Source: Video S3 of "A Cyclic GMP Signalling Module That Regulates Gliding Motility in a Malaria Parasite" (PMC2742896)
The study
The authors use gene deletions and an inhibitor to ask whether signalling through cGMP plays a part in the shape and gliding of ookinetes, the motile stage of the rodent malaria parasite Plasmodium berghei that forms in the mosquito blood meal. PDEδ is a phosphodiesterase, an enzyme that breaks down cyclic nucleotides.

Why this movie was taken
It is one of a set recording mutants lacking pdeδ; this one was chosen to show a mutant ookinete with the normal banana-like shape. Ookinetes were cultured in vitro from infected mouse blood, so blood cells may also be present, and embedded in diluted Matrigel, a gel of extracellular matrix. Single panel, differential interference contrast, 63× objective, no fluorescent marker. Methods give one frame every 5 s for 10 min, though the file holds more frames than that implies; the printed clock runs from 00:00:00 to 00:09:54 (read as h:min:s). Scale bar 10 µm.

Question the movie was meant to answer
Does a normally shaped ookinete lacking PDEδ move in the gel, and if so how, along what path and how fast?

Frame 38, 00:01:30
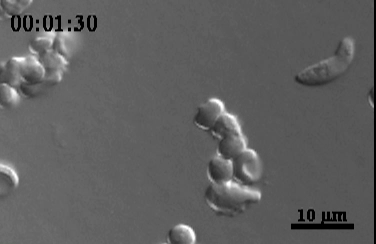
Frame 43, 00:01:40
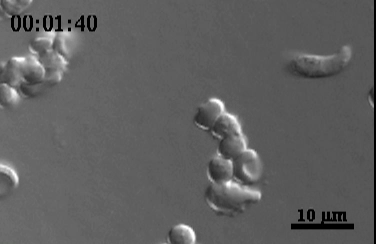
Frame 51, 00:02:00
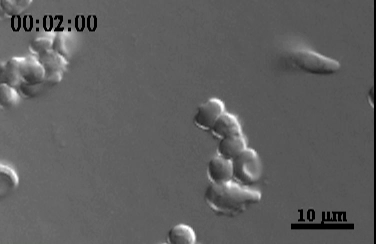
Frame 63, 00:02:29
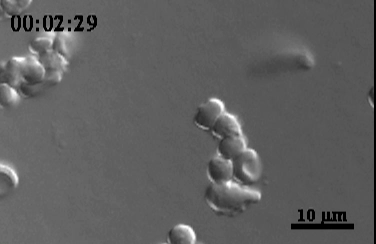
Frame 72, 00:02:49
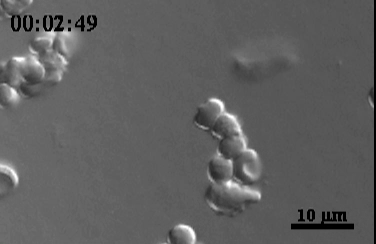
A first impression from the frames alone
The bend cycle seems to keep pace with distance travelled rather than with time. Bends to the same side peak near 00:01:30, 00:03:00, 00:05:00, 00:07:40 and 00:09:10, so cycles last roughly 85 to 160 s. Rough positions of the leading end on the contact sheets give about 11 to 14 µm of net advance in each cycle. Time per cycle thus varies nearly twofold, while distance varies only by about a quarter. If real, turning is geared to advance, as a chiral pellicle or a fixed motor and adhesin geometry would do. An internal clock, such as a cGMP or calcium rhythm, would not predict this. Loss of PDEδ would then change how fast the parasite runs without changing its screw pitch. There are only four cycles, the leading end is blurred at some peaks, and travel in depth is missed.

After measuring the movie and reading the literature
Parasite's bend cycle follows distance more than time
In one gliding mutant malaria parasite, each of four side-to-side bend cycles covered about 13 µm although they took 90 to 163 seconds, as expected if the cell bores along a corkscrew path of roughly fixed pitch, but one cell seen in two dimensions cannot settle it.

Tests first that could not be run: depth was not recorded, rotation about the long axis was not measured, and there is one normally shaped PDEδ-lacking cell. Wild type does not replicate the finding. The claim is therefore about four cycles of one cell.

A malaria ookinete glides through gel by an actomyosin motor and normally follows a helix; seen from one side it bends alternately left and right. The first reader proposed that the bend cycle keeps pace with distance, not time. After removing repeated frames, I tracked the midline and its signed bend. Same-side peaks come at 90, 180, 302, 465 and 555 s. Cycles last 90, 122, 163 and 90 s, yet the centroid travels about 12.5, 13.3, 12.8 and 13.8 µm: CV about 0.05 for distance, 0.30 for time. Eight half cycles agree (0.15 against 0.37). Sliding the events along the track matches this in under 2% of shifts.

Several measurements go the other way. Opposite-side peaks show no advantage for distance (0.14 against 0.15). Paths of the two ends vary more than time at some markers. In two near-stalls the bend shifted with only about 1 µm of projected travel, and permuting whole cycles gives only 1 in 12. Two overlapping wild-type cycles cover about 12 µm in 65 s and 15 µm in 90 s, so distance simply follows time there.

The likeliest explanation is ordinary. The body stays close to where its front has been (median 0.8 µm for the centroid), and one kink seems to stay put in the gel while the cell slides through. Bending is then mostly the shape of a helical path, and a cycle is one pitch. A published 3D study gives wild-type pitch 12.6 ± 4.2 µm, and the source paper attributes the helix to angled microtubules and crescent shape. That cause was not tested here.

The gearing is not universal. A round pdeδ cell rotates on the spot, and in cytochalasin D the few helical tracks had shorter pitch as well as longer period. A nearly stalled gcβ mutant keeps one bend direction for ten minutes, which fits gearing, but it also lacks a cGMP source and so does not cleanly exclude a cGMP clock. Whether PDEδ alters speed without altering pitch cannot be judged from one cell per genotype.

What I did not find in print is the within-cell comparison; the source plots rotation and advance as ten-minute averages against cell length. It is a small extension of known helical gliding, to be settled by 3D tracking of many cells.

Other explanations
(1) Chance in four cycles of one cell. For: opposite-side peaks show no contrast, full-cycle permutation is only 1 in 12, markers of one track are not independent. Against: half cycles (0.2% by permutation) and shift tests. About 15%.
(2) Projection artefact: missed depth travel makes path look constant. For: the cell is foreshortened and defocused around 400-500 s. Against: foreshortening correction leaves 0.08 against 0.30 for same-side peaks; this correction assumes a fixed cell length. About 7%.
(3) An internal clock (cGMP or calcium rhythm) times the bends. For: bend changes during near-stalls; the round S5 cell turns with a repeat of very roughly 150 s without advance (by eye). Against: cycle time varies 1.8-fold; the gcβ cell keeps one bend direction, though that cell also lacks a cGMP source, so it does not cleanly refute a cGMP clock. No calcium or cGMP was imaged. About 5%.
(4) Bends imposed by gel structure. For: at least one kink seems fixed in the gel. Against: bends alternate regularly. Gel structure is not visible, so untested. About 3%.
Separate claim, PDEδ loss changes speed but not pitch: not testable with one S1 cell and one S3 cell, and the paper reports normal speed in normally shaped mutants.

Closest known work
Nearest: PMC4286792 (passages opened; Kan et al. 2014). P. berghei ookinetes in Matrigel in 3D: left-handed helix, pitch 12.6 ± 4.2 µm, period 1.6 ± 0.4 min, linked to corkscrew shape. Same: helix, pitch, period, proposed cause. Different: one FFT period per track, so it does not show period varying while pitch holds within a cell. Against gearing: across cells pitch varies no less than period, and six helical tracks in cytochalasin D had longer period and also shorter pitch (8.0 µm).
PMC3906025 (passages opened; Toxoplasma): irregular left-handed corkscrews with bursts of speed; pauses show low velocity with rapidly fluctuating curvature and torsion, which resembles our near-stalls and speaks against strict gearing.
PMC3402405 (passages opened): wild-type ookinetes helical, IMC1h knockouts straight.
PMC8033522 (one passage opened): sporozoite helices in hydrogel; abstract says ookinetes adapt path but not speed to elasticity.
Left as new: the within-cell comparison of distance and time per bend cycle, in one cell. Searches in checks did not find it.

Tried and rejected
A mask on absolute DIC difference split the bright and dark sides and lost the cell late; replaced by pseudo-phase segmentation. Signed rate of bend change did not track speed (rho -0.09); its absolute value did (rho 0.49, matched by none of the shifts), so there is no one-sided power stroke. Net leading-end displacement is a poorer measure: CV 0.07-0.12 for same-side peaks but 0.24-0.29 for upward crossings, above time CV 0.14. The half-cycle correlation of duration with speed (rho -0.91) is not used as evidence because speed contains duration. Wild type as a replicate was rejected: about 12 µm in 65 s (cups) and 15 µm in 90 s (arches), so distance varies with time at near-constant speed, and the mask is poor at 50-70 s. After 155 s it meets blood cells and was not tracked.

